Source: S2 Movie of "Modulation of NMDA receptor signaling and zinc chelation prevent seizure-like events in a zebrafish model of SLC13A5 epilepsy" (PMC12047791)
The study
SLC13A5 is a citrate transporter of the cell membrane, and mutations in it cause infantile epilepsy in humans. The authors made CRISPR loss-of-function mutations in the two zebrafish versions of the gene, slc13a5a (5a) and slc13a5b (5b), and examine brain activity, metabolism and behaviour in the larvae.

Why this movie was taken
It is part of the live calcium imaging of the brain. It shows the midbrain of a 3-days-post-fertilization 5a−/−;5b−/− double mutant with no drug treatment described; S1 Movie is the wild-type counterpart. The larva carries Tg(elavl3:Hsa.H2B-GCaMP6s), a neuron-specific calcium sensor (green, brighter when calcium rises; the H2B tag places it in nuclei). Larvae were immobilized with α-bungarotoxin and tricaine, kept unpigmented with PTU and embedded in agarose. Single panel, single confocal plane, 10X objective. The methods give 9.6 frames per second for about 5 min; the caption says 1,000 fps, and how the file's 360 frames map to real time is not stated. No clock or scale bar.

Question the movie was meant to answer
What does calcium activity in individual midbrain neurons look like over time in the double mutant, for comparison with wild type?

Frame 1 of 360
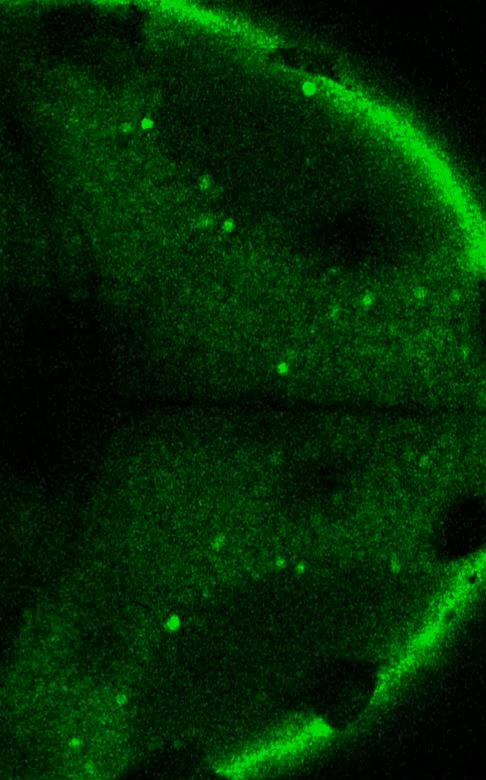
The two halves of the larval midbrain, probably the optic tecta, lie either side of a dark midline seam. Neuronal cell bodies pack the inner, faintly speckled territory, and their axons and dendrites probably fill the darker lens-shaped zones nearer the surface, where a nuclear sensor has little to report. The bright outer rim is probably skin or other surface tissue rather than firing neurons.

When a neuron fires, calcium enters through voltage-gated channels and some glutamate receptors and spreads to the nucleus, where H2B-GCaMP6s brightens. The nuclear signal rises and falls slowly, over seconds in other zebrafish work, so it reports bursts rather than single spikes. Normally inhibition keeps such activity sparse. SLC13A5 carries citrate into cells with sodium; without both zebrafish copies, cell metabolism or extracellular citrate, which binds zinc and calcium, could change and shift excitability. The movie tests how individual neurons behave in that condition.

At this moment, roughly twenty nuclei stand out across both halves while most neurons remain at a dim baseline, so there is no tissue-wide synchronous discharge. One frame cannot separate neurons with raised calcium from nuclei that are steadily bright because of high sensor expression or poor health; only later changes in brightness will.

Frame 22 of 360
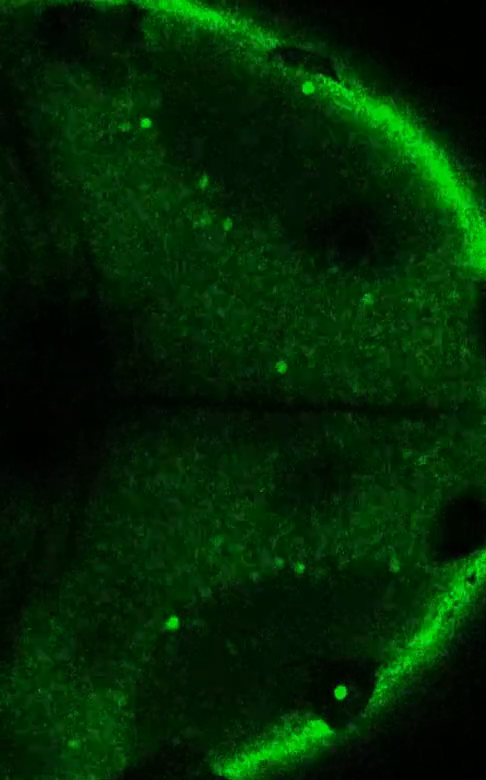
One neuron has switched from rest to a strong calcium rise while its neighbours stay as they were. In the dark pocket beside the lower surface, a nucleus that was invisible at the start appears faintly just past the middle of the interval, then within about ten frames becomes one of the brightest cells. It brightens in place, so a calcium influx from a burst of firing is likelier than a cell drifting through, although a shift into the focal plane cannot be excluded. Its superficial position would suit a tectal superficial interneuron, but that identity is a guess.

Most nuclei that were bright at the opening lose signal together over these frames, typically by about a third; the weaker ones sink to baseline and the brightest stay visible. Such a shared fall straight after imaging begins could be calcium being cleared after a response to the onset of laser light, which larvae can see, or early bleaching of the sensor; the movie does not separate these. No wave spreads from the new cell, so its rise is isolated activity, not a seizure-like discharge.

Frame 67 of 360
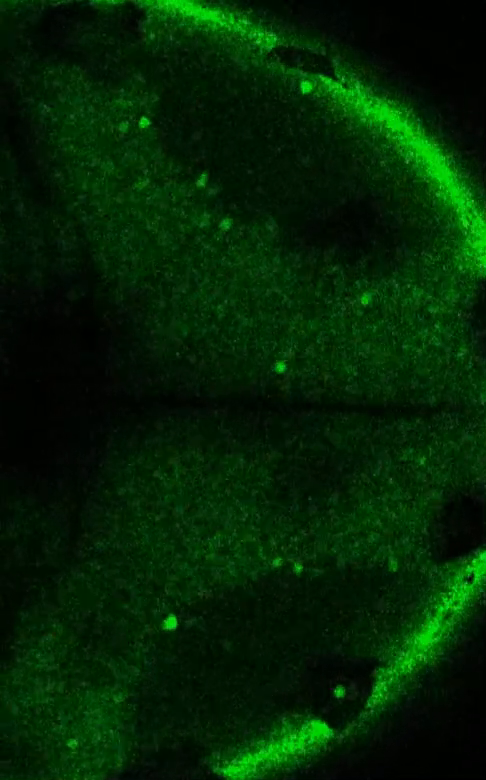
The neuron in the superficial pocket comes down from its calcium rise quickly and then settles on a raised level. It loses more than a quarter of its peak within the first half of the interval, falls only a little further in the second, and still holds about 60% of the peak at the end. A fast rise, a partial fall and a shelf would fit a strong burst followed by weaker continued firing or slow calcium entry, read through a nuclear sensor that releases calcium with a lag.

One of the bright nuclei along the border between the upper half's cell-body layer and the presumed neuropil also has a clear peak: it brightens by about half near frame 42 and is back to its starting level by the end. The bright nucleus next to it along the border does not do the same, so a burst of firing is likelier than a focus shift, and at least this border cell reports changing calcium rather than only high sensor expression. In the lower half, a nucleus deep to the border may flicker weakly around frame 41, but it barely clears the noise. These events are staggered and neither half brightens as a whole.

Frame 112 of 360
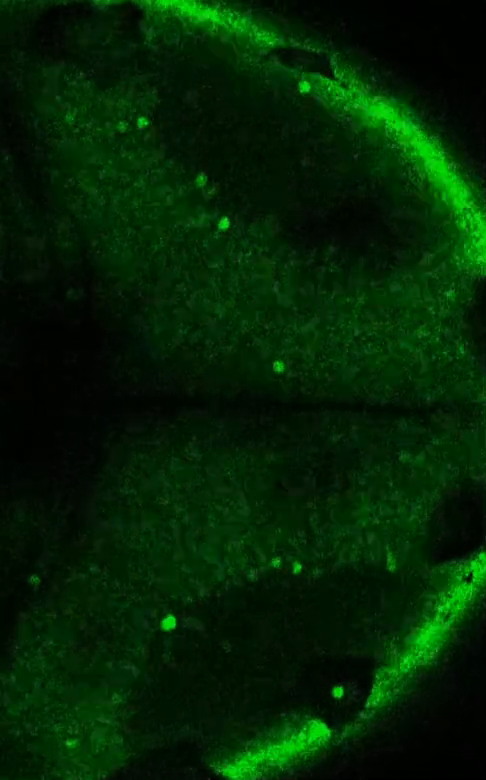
Another neuron fires and recovers fully. At the edge of the cell-body layer, close to the steadily bright nucleus bordering the lower neuropil, a nucleus at baseline brightens about a third of the way through the interval, peaks near the middle, then fades more slowly and is gone by the end. Fast calcium entry during a burst followed by slower clearance and sensor unbinding would give this shape. Its bright neighbour changes little, which argues against a focus shift and suggests that the burst did not spread to the cell next door.

The active border neuron of the upper half rises again, peaking near frame 88 and climbing to a still higher level at the end, so it is firing in repeated bursts. Also in the upper half, a nucleus within the cell-body layer that has been bright since the opening sinks to near baseline over the first half of the interval, probably the end of a long calcium rise. Late on, a nucleus at the inner margin of the lower half makes a rapid rise from baseline, peaking near frame 107. The superficial neuron has stopped fading and even recovers some brightness, so calcium entry probably continues. Activity stays scattered and asynchronous.

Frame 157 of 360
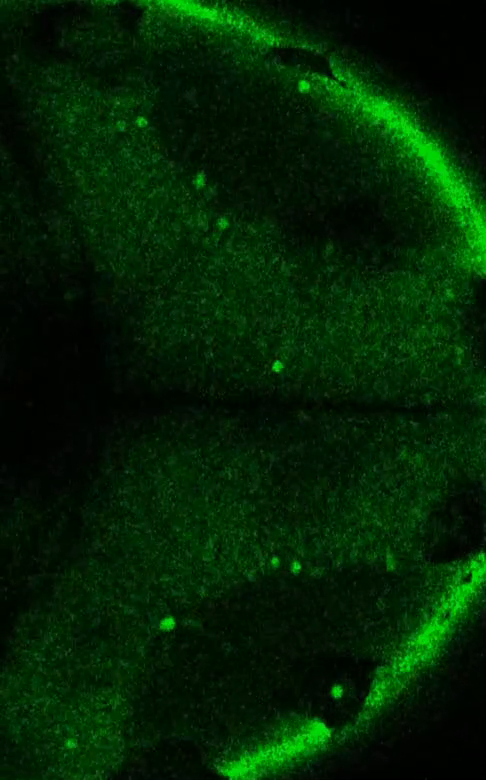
Calcium falls in most of the recently active neurons, with one modest new burst. In the upper half, the repeatedly active border neuron reaches its highest peak just as the interval opens, then drops by about a third within twenty frames and levels off, still visible. Its neighbour along the same border brightens slightly instead, so calcium clearance after a burst is likelier than a focus shift. The neuron at the inner margin of the lower half falls steeply from its peak to a faint tail and is almost lost by the end, completing a fast-rise, slow-fall transient.

The new event is in the upper half, at the end of the cell-body layer nearest the outer surface: a nucleus at baseline brightens shortly before frame 130, peaks around 135 and sinks most of the way back by the end. It is much weaker than the earlier bursts, so firing was probably brief or the nucleus lies partly out of the focal plane.

The superficial neuron declines only slowly from its raised level, which suggests continued calcium entry or slow recovery. Neither half brightens together, so synchronous discharge is still absent.

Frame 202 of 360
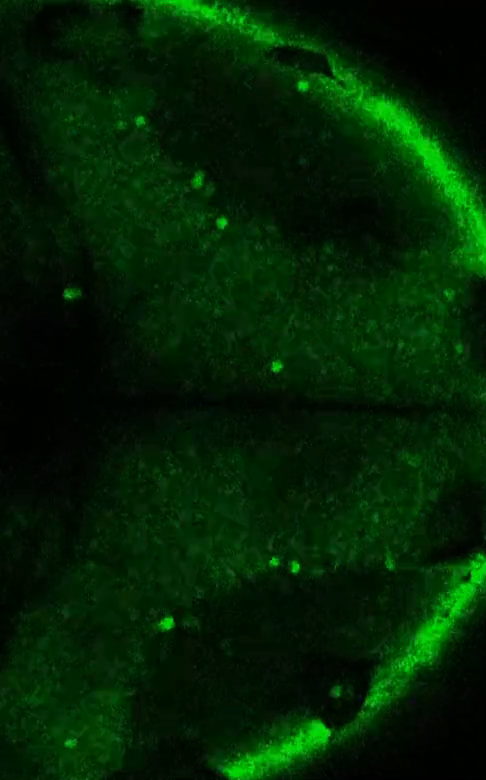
New calcium rises begin in several scattered neurons while the superficial one is at last recovering. The strongest comes at the very end: in the dark zone where the upper half's cell-body layer ends beside the midline, a nucleus barely above background until about frame 197 becomes one of the brightest cells within five frames. It brightens in place while its surroundings stay dim, so a burst of firing is likelier than movement, although its decay has yet to be seen. It may belong to a region next to the tectum, but that is a guess.

Earlier, a neuron in the lower half, on the midline side of the cell-body layer, rises from baseline at about frame 170, peaks near 180 and is gone by 197; a second one nearby follows with a shorter rise around 190. Their closeness could reflect shared input or chance. In the upper half, the deeper of two neighbouring bright nuclei brightens a little and then loses almost half its signal, and the repeatedly active border neuron starts another rise as the interval closes.

The superficial neuron fades steadily and reaches about half its level at the start of the interval, so its calcium was raised for a long time but not permanently. Activity remains sparse, with no discharge of either half.

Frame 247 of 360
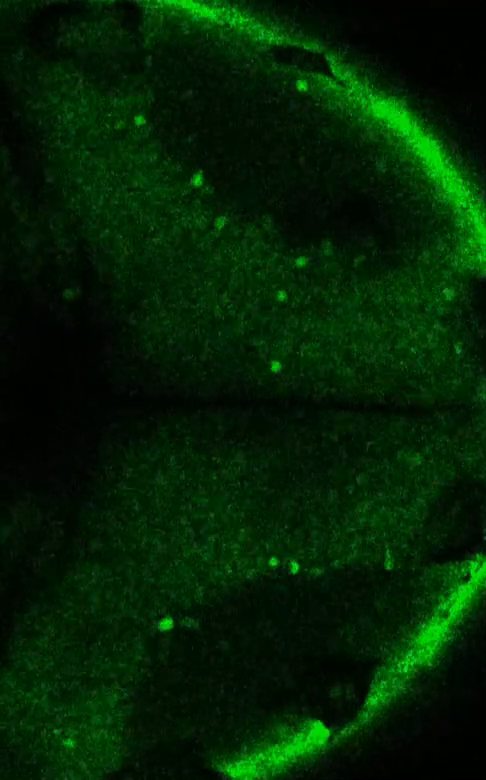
Two neurons in the upper half raise their calcium almost together. One sits at the border with the presumed neuropil and the other about four nuclear widths away, a little deeper in the cell-body layer; after a slight earlier creep in the deeper cell, both abruptly stand out around frames 226 to 230, the border cell more strongly. The border cell then fades by about half, while the deeper one dims near frame 241 and brightens again by the end, probably a second burst. Shared synaptic input could explain the timing, as could direct connection or coincidence. A common focus shift is unlikely because nearby nuclei do not appear with them and their later courses differ.

The neuron near the midline drops to about a third of its peak by frame 231, completing a transient and supporting the firing interpretation. The superficial neuron sinks almost to background. The repeatedly active border nucleus of the upper half peaks again near frame 205 and then falls to about half, so its signal follows calcium, at least in part. Recruitment stops at the pair; neither half discharges as a whole.

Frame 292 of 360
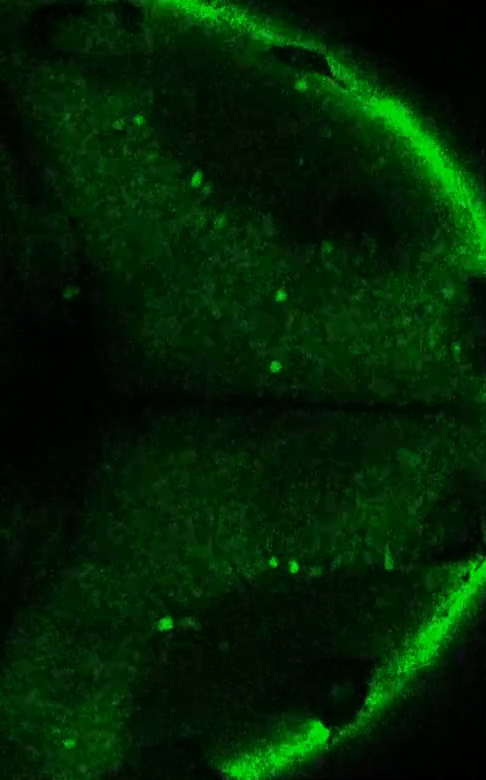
Both neurons of the upper-half pair stay active, but on different courses. The border cell keeps fading to about a fifth of its first peak by frame 257, then brightens again within a few frames to more than half of that peak, holds it until about 270, and is gone by 286. Renewed calcium entry before the nucleus had fully cleared would give this shape, so this cell has fired a second burst. The deeper cell does not dip with it: its calcium climbs slowly through most of the interval, passes its own first peak near the middle and is still high at the end. Sustained or repeated firing in the deeper cell would explain the climb. Because the two cells rose together but now differ, a brief shared input or coincidence is likelier than tight coupling, and a common focus shift is ruled out as the cause of the border cell's second rise.

In the lower half, two nuclei flare briefly in turn, one near the inner margin around frame 270 and another farther along the cell-body layer around 274, and both are lost within about ten frames. Their rises overlap the border cell's second burst, but one overlap does not establish a link. Neither half brightens as a whole, so excitation remains confined to scattered cells.

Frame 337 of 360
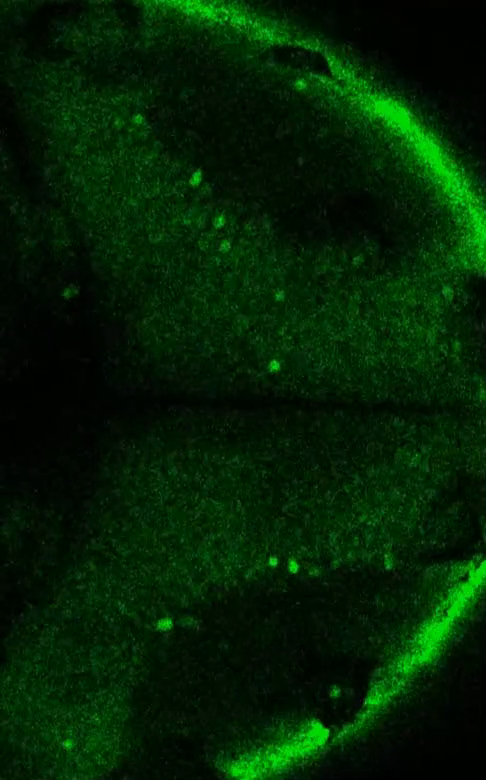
The superficial neuron of the lower half fires again. Only a faint, diffuse remnant remains in its pocket for the first half of the interval; then, between frames 318 and 323, a compact nucleus brightens to about 40% of the first peak and dims by the end. It lies well within one nuclear width of the earlier position once slow tissue drift is allowed for, so the same cell is the simplest reading, though a close neighbour cannot be excluded. A second fast rise supports renewed calcium entry during a burst, and this cell's activity is therefore probably episodic, with long quiet gaps.

In the upper half, the deeper neuron of the earlier pair loses most of its calcium by midway, then partly recovers in the second half, probably through another bout of firing. A weaker nucleus at the neuropil edge is lost over the first half. A third nucleus, deeper in the cell-body layer, rises as the interval opens, peaks near frame 300 and fades slowly to a trace. At the very end, another nucleus appears just deeper than the repeatedly active border nucleus, probably the start of a new burst, its decay not yet seen. These events are staggered and the surrounding tissue does not brighten together, so activity still switches among scattered cells.

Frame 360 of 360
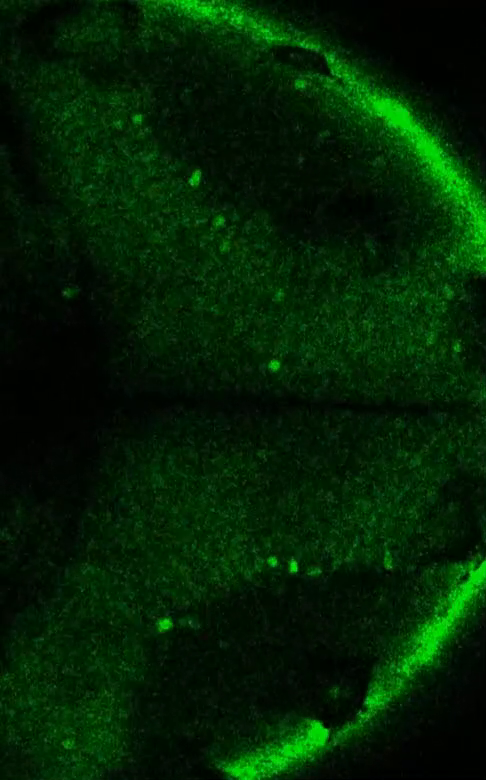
The latest calcium rises reach their end with no strong new burst. The neuron in the lower half's superficial pocket fades to about a third of its second peak, without the long raised level that followed its first rise, so this burst was probably shorter. In the upper half, the nucleus just deeper than the bright border nucleus keeps climbing to about frame 352 and then dims; the decline supports a burst, but only its beginning is recorded. The deeper neuron of the earlier pair slips down slightly, and a weak nucleus at the edge of the presumed neuropil sinks into the background. The bright cell near the midline seam stays steady, which argues against a general loss of focus.

Over the whole recording, double-mutant neurons fire in scattered, sometimes repeated episodes without tissue-wide discharge. Hyperexcitability could still lie in how many cells fire or how often, which requires the wild-type comparison. Tricaine, which blocks sodium channels, may have restrained firing, although in other work on zebrafish larvae its effect on brain-wide activity was modest, starting with a drop of about 20% (PMC11458748).

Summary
Calcium enters neurons when they fire, and nuclear H2B-GCaMP6s reports bursts as a quick brightening and slower fading. In this double-mutant midbrain, most neurons stayed at a dim baseline while single cells switched on at different moments. Real time per frame is unknown, so times are frame numbers. Most nuclei bright at the opening dimmed together over the first 20 frames. A neuron in the lower half's superficial pocket rose between 12 and 22, fell to about 60% of its peak by 67, stayed raised to about 165 and sank to background by 240. A cell at the lower neuropil border rose and recovered between 81 and 112, one at the inner margin peaked near 107, a cell on the midline side of the lower half near 180, and a neuron near the midline at 203. Two upper-half neurons rose together around 226; the border one fired again near 262 and was silent by 286, while the deeper one stayed active, with dips near 241 and 318. One border neuron of the upper half rose repeatedly, peaking near 42, 88, 114 and 205. The superficial neuron fired again at about 318. Several other nuclei stayed bright throughout. No wave or tissue-wide discharge appeared.

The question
The movie answers well for single cells. It shows that individual mutant neurons have sparse, mostly asynchronous calcium rises, of differing length and sometimes repeated. Frames 22, 67 and 202 show the superficial neuron's rise and long decay; 202 and 247 show the midline neuron; 247 and 292 show the pair; 337 and 360 show the late re-firing. Counted in the same way, 17 places in this movie made at least one strong, fast rise (24 rises in all) against one in the wild-type S1 movie, and 23 against 4 at a lower threshold, with similar tissue brightness. That fits more frequent firing in the mutant, but each movie is one larva, the imaged planes differ, the wild-type tissue in view is about a quarter smaller, and a vehicle-treated double mutant (S10 Movie) gave only 4 strong rises, so animals vary. One plane, a slow nuclear sensor, uncertain timing and tricaine also limit it. The absence of a seizure-like discharge here does not exclude hyperexcitability; the difference seen is in how many cells fire and how often.

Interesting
First, the superficial neuron kept raised calcium for over 100 frames, yet its later, smaller rise faded without a shelf. Prolonged firing, NMDA-receptor activation (which citrate could enhance by binding zinc; PMC6155422) or slow clearance could explain this; a small focus shift may contribute. Confidence is moderate for the difference, low for cause. Volumetric imaging with a cytosolic sensor and electrical recording, with and without receptor block, in both genotypes, would test it.

Second, persistently bright nuclei gather at the neuropil border, and they are not all alike: one rises and falls repeatedly, while others brighten or dim slowly and smoothly. The wild-type movie also has steady bright nuclei along this border, so they are not peculiar to the mutant. The tissue drifts by nearly one nuclear width during the recording, so a slow focus change could produce the smooth trends, whereas the repeated peaks probably report firing. A calcium-insensitive nuclear red reference, birth-dating and a cell-death stain would separate strong expressers, mature active neurons and unhealthy cells.

Third, two upper-half neurons rose almost together, and each rose again, but at different times. Brief shared input is possible, with coincidence just as likely. Confidence is low from one event. Longer recordings with shuffled-time correlation, then stimulating one cell while imaging the other, would test coupling.

